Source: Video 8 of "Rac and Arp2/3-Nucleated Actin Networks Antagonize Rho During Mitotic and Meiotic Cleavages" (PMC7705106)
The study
The authors change the activity of the small GTPase Rac and of the Arp2/3 complex, which nucleates branched actin, in dividing sea urchin embryos and in maturing oocytes of the bat star Patiria miniata, and film actin, active Rho and microtubules.

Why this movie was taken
It tests an Arp2/3 inhibitor during the first meiotic division. Oocytes were injected with mRNA for Lifeact (actin filaments, shown white) and tagged tubulin (microtubules, including the meiotic spindle, shown red). They were matured with hormone and, 40 min after germinal vesicle breakdown, given 0.1% DMSO as control (left, labelled DMSO) or 100 µM CK-666 (right, labelled CK666). Spinning disk confocal; each frame shows a 20 µm medial slab (0.5 µm steps). The caption gives 30 s between images; the file has 18 frames, with no clock or scale bar. The spindle forms near the site where a polar body is normally extruded.

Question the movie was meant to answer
How do the spindle, the actin and the oocyte surface behave during first meiosis with and without the Arp2/3 inhibitor?

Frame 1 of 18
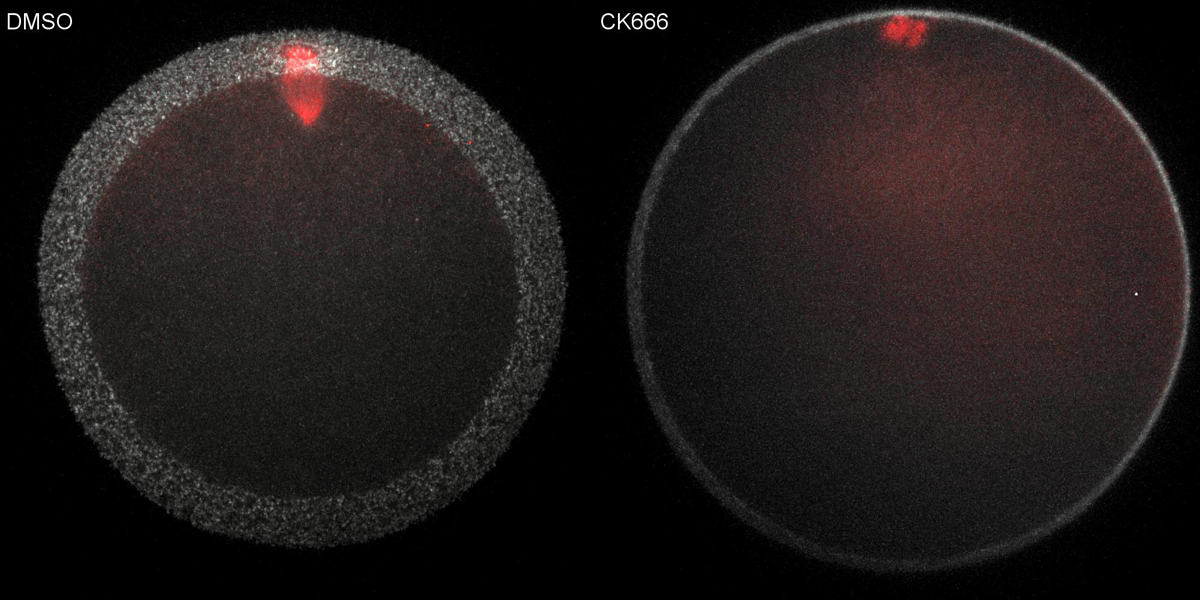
These are sea star oocytes entering a very unequal division. After hormone-induced germinal vesicle breakdown, a small meiotic spindle sits at the animal pole, normally with one pole against the cortex and its axis perpendicular to the surface. When the chromosomes separate, the cortex over the outer pole bulges and a contractile ring, built from actin and myosin downstream of Rho, pinches off a tiny polar body. Arp2/3 nucleates branched actin, which could help anchor the spindle, stiffen the cortex outside the ring, or restrain Rho-driven contractility. CK-666 tests which of these steps depend on it.

The control spindle is already docked and upright: tubulin forms a dense body tapering to a point in the cytoplasm, with its outer end embedded in the cortex. Lifeact is brighter where it crosses the cortex, perhaps actin gathering at the extrusion site, but the surface has not bulged. In CK-666, the microtubules form a short, lobed cluster just beneath the cortex. The spindle has therefore reached the surface, but it may be tilted, compact or disorganised; its axis is unclear. Both oocytes are still round. The control's broad, speckled actin band probably reflects curved surface captured in the slab, so its width cannot be compared with the thin CK-666 rim.

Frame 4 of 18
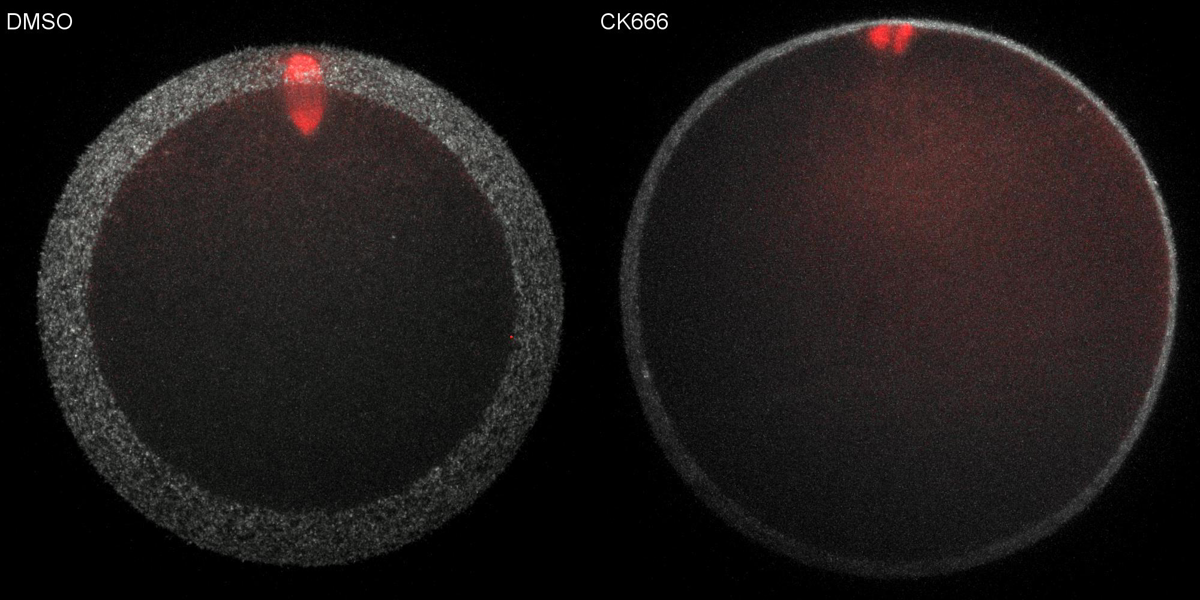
Over about 1.5 min the control oocyte brings its outer spindle pole closer to the animal surface, so docking is still tightening. The spindle stays upright and keeps its pole-to-pole length. Tubulin forms a rounder, brighter outer end, the inner tip stays sharply focused and the middle is paler, which fits metaphase or the very start of anaphase; the chromosomes are unlabelled. Lifeact beside the spindle starts 20 to 30% brighter than the neighbouring animal cortex and falls level with it, while that neighbouring cortex brightens a little. The early patch therefore looks like a transient actin accumulation that disperses at the docking site, not the start of a ring.

In CK-666, the loose cluster resolves into two compact lobes side by side under the cortex, split by a dark cleft. The simplest reading is a short spindle lying nearly parallel to the surface, perhaps with chromosomes excluding tubulin from the gap, though two poles seen obliquely would look similar. The pair has barely spread, so this is not clear segregation. If it does lie flat, Arp2/3 may help seat one pole on the cortex. Neither oocyte bulges yet.

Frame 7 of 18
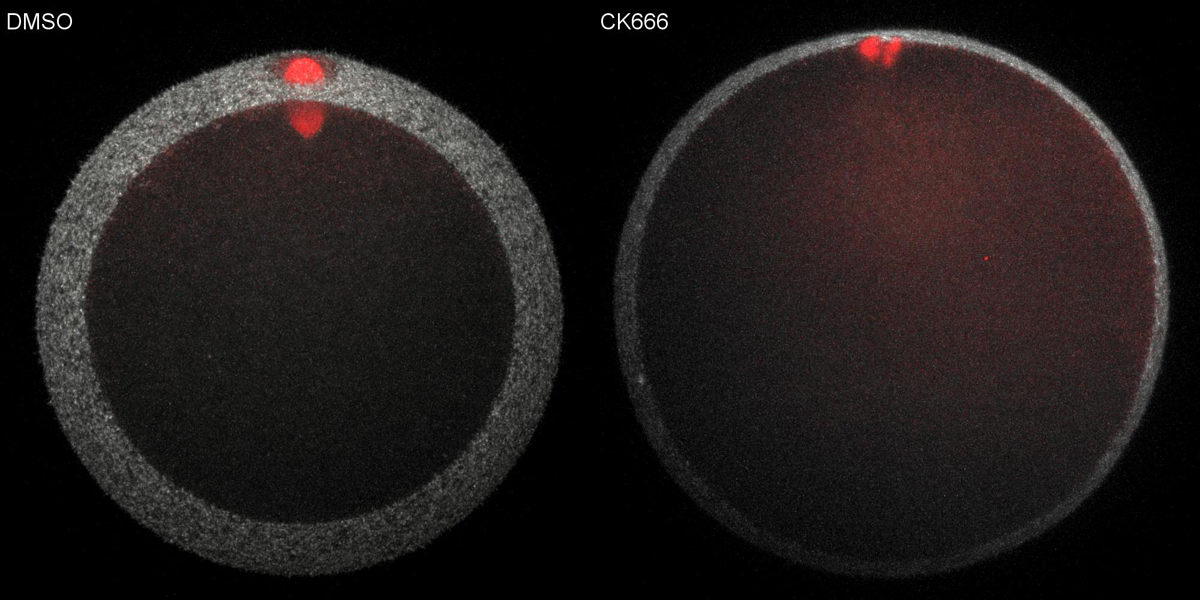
The control oocyte is clearing actin from the cortex over its outer spindle pole. Lifeact beside the tubulin dome drops to about 70% of the neighbouring level within 1 min and stays low, opening an actin-poor window wider than the dome, while the surrounding animal cortex brightens by nearly a fifth. Faint tubulin, perhaps astral microtubules, lies in the window, so the pole may direct the clearing and make a soft spot for extrusion; the cause is not tested here. The spindle stays upright and the same length. Its middle seems to empty of tubulin, but that gap follows the edge of the brightening Lifeact band, which hides dim tubulin in the overlay. Where the middle is uncovered it remains about two thirds as bright as the inner pole, as before, so anaphase cannot be dated from it. No bulge or ring is visible.

In CK-666, the two tubulin lobes remain side by side beneath the cortex, no farther apart. That persistence favours a misoriented or collapsed spindle over delayed docking, but cannot separate metaphase delay from short-range segregation. The Lifeact rim thickens as the outline starts to shrink, so drift or a change of shape in the slab explains it better than actin assembly.

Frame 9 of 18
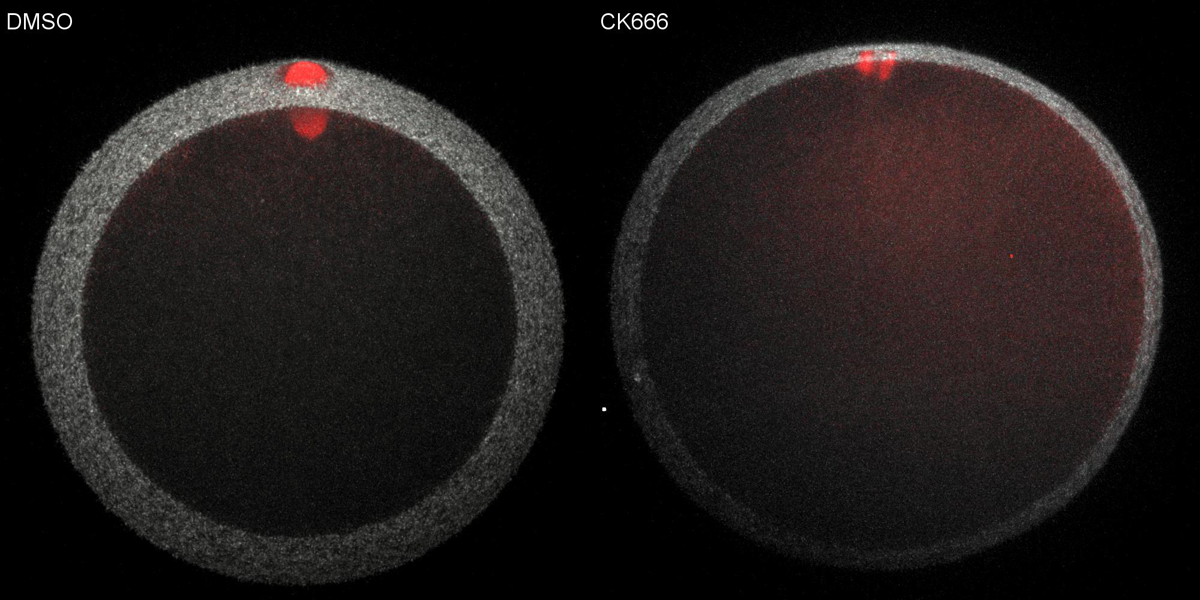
The control oocyte is drawing its actin boundary in around the outer half-spindle. The Lifeact-poor window shrinks from about one and a half times the width of the tubulin dome to about the dome's own width, as cortex at its flanks recovers to nearly the neighbouring level and a thin Lifeact line forms over the outer edge. This defines the small patch that could become the polar body, but no clear bulge or constricting ring has formed. The two spindle ends move slightly closer and the inner cone loses its point. That fits anaphase without spindle elongation, as in other starfish oocytes, where poles approach toward telophase (PMC12542822), though the chromosomes are unlabelled and Lifeact overlaps the dome's inner face and the middle.

In CK-666, two small Lifeact-poor windows now lie over the paired tubulin lobes, roughly one per lobe. Both ends of the spindle therefore seem to touch and locally clear the cortex, which strengthens the case for a spindle lying flat and suggests that some clearing survives Arp2/3 inhibition. Spacing between the lobes is unchanged. The oocyte has begun to shorten along the animal–vegetal axis, although a change in the optical section could contribute and probably thickens the Lifeact band.

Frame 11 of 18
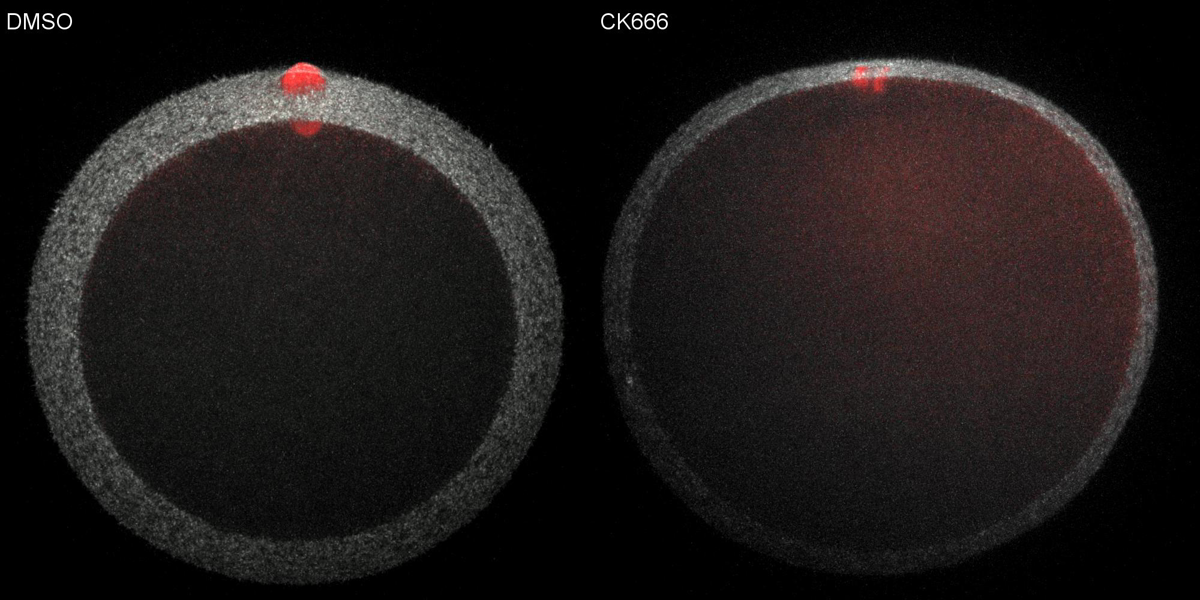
The control oocyte has begun to extrude its polar body: the outer half-spindle now sits in a small bulge above the surrounding surface, clearest in the last 30 s. The spindle ends have come slightly closer together, so elongation does not drive the bulge, while the neighbouring cortex draws inward and the animal half loses some roundness. Cortical pressure into a softer pole is possible, but in other starfish oocytes blebbistatin leaves the protrusion its normal size and blocks only its closure (PMC5636809), so contraction need not be what raises it. Lifeact closes around the dome, and a thin arc crosses it in the last 30 s, the first hint of a ring; no constricted neck is resolved. The inner half-spindle looks smaller largely because the Lifeact band has shifted over it.

In CK-666, the oocyte continues to flatten near the animal pole, so some large-scale contractility probably survives Arp2/3 inhibition, although a shift in the slab could contribute. Its two tubulin lobes remain close together and look fainter beneath the Lifeact, the actin-poor windows over them are fading, and there is no local bulge. This suggests that the failure lies in coupling spindle and cortex, but delay remains possible.

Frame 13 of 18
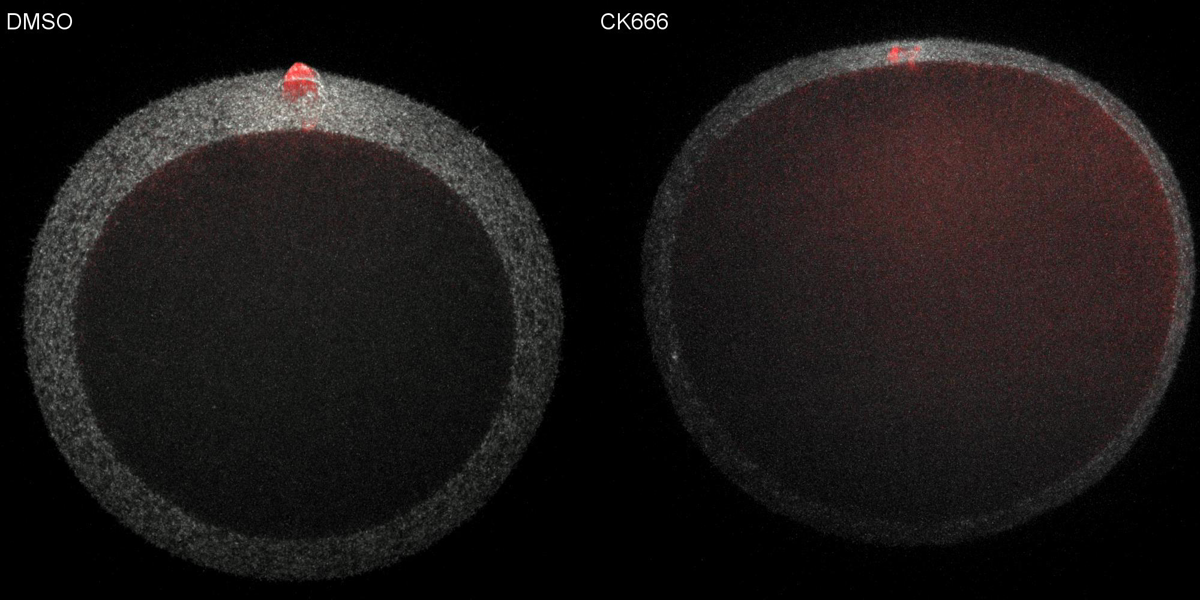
The control oocyte is now closing its cortex around the base of the polar body. Over 1 min the outer tubulin dome narrows by about 30% and becomes peaked, while Lifeact sharpens into bright lines over and across it, the inner one moving down to its base. This is good evidence for a contractile ring, though no separated polar body is visible. The animal shoulders flatten, and Lifeact stays about 20% brighter beside the pole than farther out as the rest of the cortex dims, consistent with contractile actomyosin concentrating there; Rho is not imaged. The inner half-spindle shrinks to faint remnants in the overlay because the Lifeact band has moved across it, so microtubule disassembly is not shown, though its end has also drawn a little toward the surface.

In CK-666, the oocyte becomes lopsided as one animal shoulder flattens, continuing the earlier shortening. The whole oocyte also jumps sideways in the last 30 s, so the suddenness of the distortion is unreliable, but the gradual flattening strengthens the case that contractility survives Arp2/3 inhibition. The paired tubulin lobes look smaller and patchier beneath the Lifeact without separating or forming a bulge. Contraction may be proceeding without a correctly seated spindle pole; delay cannot be excluded.

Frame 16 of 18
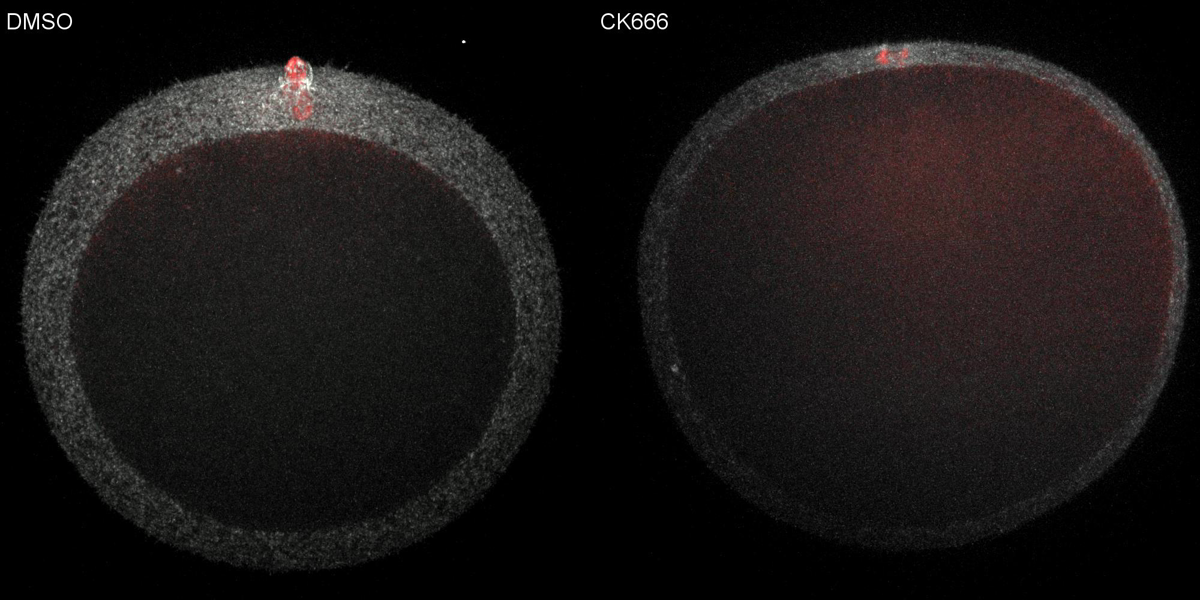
The control oocyte is constricting the neck of its polar body. Over about 1.5 min the protruding outer tubulin narrows by about 40% and becomes patchy, while Lifeact condenses into bright strands at its base and along its flanks, strengthening the case for a contractile ring. Complete separation is not resolved.

The inner microtubules become visible again within the first minute as a column below the neck, because the Lifeact covering them dims and their rounded inner end draws closer to the surface. They are most simply the half-spindle kept by the oocyte; the hollow look is partly Lifeact overlap. Midzone microtubules being gathered by the ring could contribute near the neck.

In CK-666, the two tubulin lobes persist as compact spots at unchanged spacing, with the dark cleft between them. The oocyte remains lopsided, consistent with surviving contractility. Lifeact now makes a small bright point at the surface above one lobe, lasting through the last 30 s. It may be an abortive focus of cortical actin at a mis-seated pole, but nothing like the control's protrusion or ring forms. The contrast still favours failed spindle-cortex coupling, although a defective ring is also possible.

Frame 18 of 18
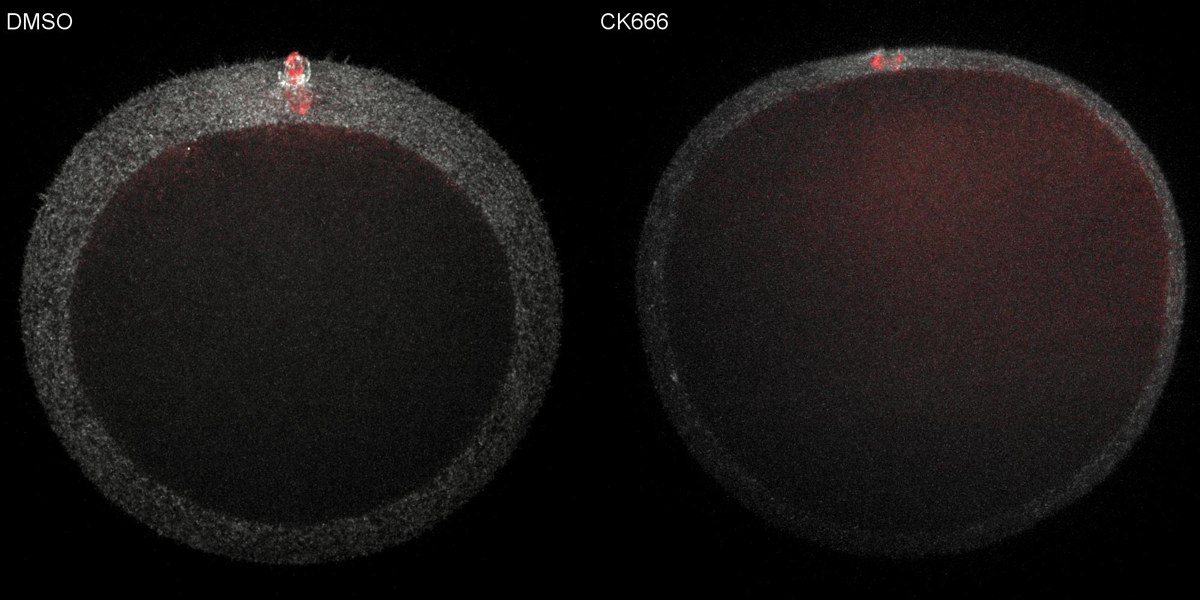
The control oocyte is finishing its first polar body, with the cortex now wrapping the extruded half-spindle. Lifeact strands run up both sides of the outer tubulin and meet in a bright line across its base, as expected from a closing ring and a cortex rebuilding over the polar body. Tubulin still lies on both sides of that line, so abscission is unproven. The inner column becomes a compact mass with a bright inner end, mostly in the last 30 s. Starfish oocytes take up to about 30 min to form the second meiotic spindle (PMC12542822), so this is more likely the retained half-spindle reorganising than a second spindle already built; two poles are not resolved.

In CK-666, the tubulin spots stay paired at the same spacing. The Lifeact point above one of them persists and forms a slight corner where the surface meets the flattened shoulder, not a polar body. Within this movie, the inhibited oocyte gets its spindle to the cortex and probably keeps global contractility, but fails or is delayed in extrusion. Poor pole anchoring remains my best guess; this single pair cannot exclude delay or a defective ring.

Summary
Sea star oocytes make a tiny polar body by seating one pole of the meiotic spindle against the animal cortex, then closing actomyosin around that pole. The control spindle was docked and upright at 0 min, beside a patch of Lifeact that dispersed by 1.5 min. By 2.5 min the cortex over the outer pole had become actin-poor, and by 4 min this window had closed in to the width of the outer half-spindle. By 5 min that half-spindle sat in a bulge crossed by a first Lifeact arc. The arc sharpened at the base by 6 min, and by 8.5 min Lifeact wrapped a protrusion less than half as wide. The spindle ends never moved apart. Abscission was not resolved, and anaphase onset cannot be dated because Lifeact hides the mid-spindle.

With CK-666, the spindle was already at the cortex at 0 min but appeared as two close tubulin lobes side by side along the surface. Small actin-poor windows lay over the lobes at about 3.5 to 4 min. The lobes neither separated nor raised a polar body by 8.5 min, although the oocyte shortened along its axis from about 3 min and a small Lifeact point formed above one lobe from 7 min. Arp2/3 activity therefore probably helps orient or anchor the spindle for extrusion.

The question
The movie answers this partly. The control goes from an upright spindle (frame 1) to local actin clearing (6 and 7), a bulge with a first actin arc (11), basal actin (13) and a Lifeact-wrapped protrusion (18). With CK-666, the paired lobes persist through the same frames with no polar body and no ring, only paired clearings (8 and 9) and a surface point (15 to 18), while the oocyte changes shape. The failure to extrude within 8.5 min is clear. Its cause is not: a flat-lying spindle fits best, and the paired clearings support it, but an oblique view, metaphase delay or a defective ring remain possible. Whether Arp2/3 is needed to reach the cortex is also open: in a second CK-666 oocyte of this study (Movie S13) the paired microtubule spots appear well below the surface throughout. Chromosomes are unlabelled, the slabs cut the two oocytes differently, and this movie has one oocyte per condition.

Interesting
First, both oocytes go through a similar cortical cycle. Lifeact in the animal cortex rises by roughly 40% to a peak at 3.5 to 4 min and then fades, and from about 3 min both shorten relative to their width (final height/width 0.95 control, 0.93 CK-666). In other starfish oocytes a Rho and myosin surface contraction wave reaches the animal pole as the polar body forms (PMC5636809), and in Movie S13 active Rho still rises and falls across the animal cortex with CK-666. The cell cycle is therefore probably advancing despite the failed extrusion. Moderately sure; drift contributes to the CK-666 outline and cortical signal. Film active Rho and chromosomes in whole-oocyte volumes.

Second, the control extrudes its outer half-spindle while the spindle ends come about a quarter closer together (frames 7 to 18). Starfish spindles in other work also shorten toward telophase (PMC12542822), so elongation does not raise the bulge. Contraction is not an established cause either, since blebbistatin spares protrusion and blocks only closure (PMC5636809). Fairly sure about the shortening, although tilt could add to it. Label poles and chromosomes, and test whether clearing cortical actin locally is enough to make a bulge.

Third, longer Lifeact spikes project from the control surface late (frames 15 to 18), while the CK-666 edge stays smooth then. Microvilli may need branched actin. Low confidence, because the optical sections differ. Compare matched surface views with a membrane marker, and wash out the drug.

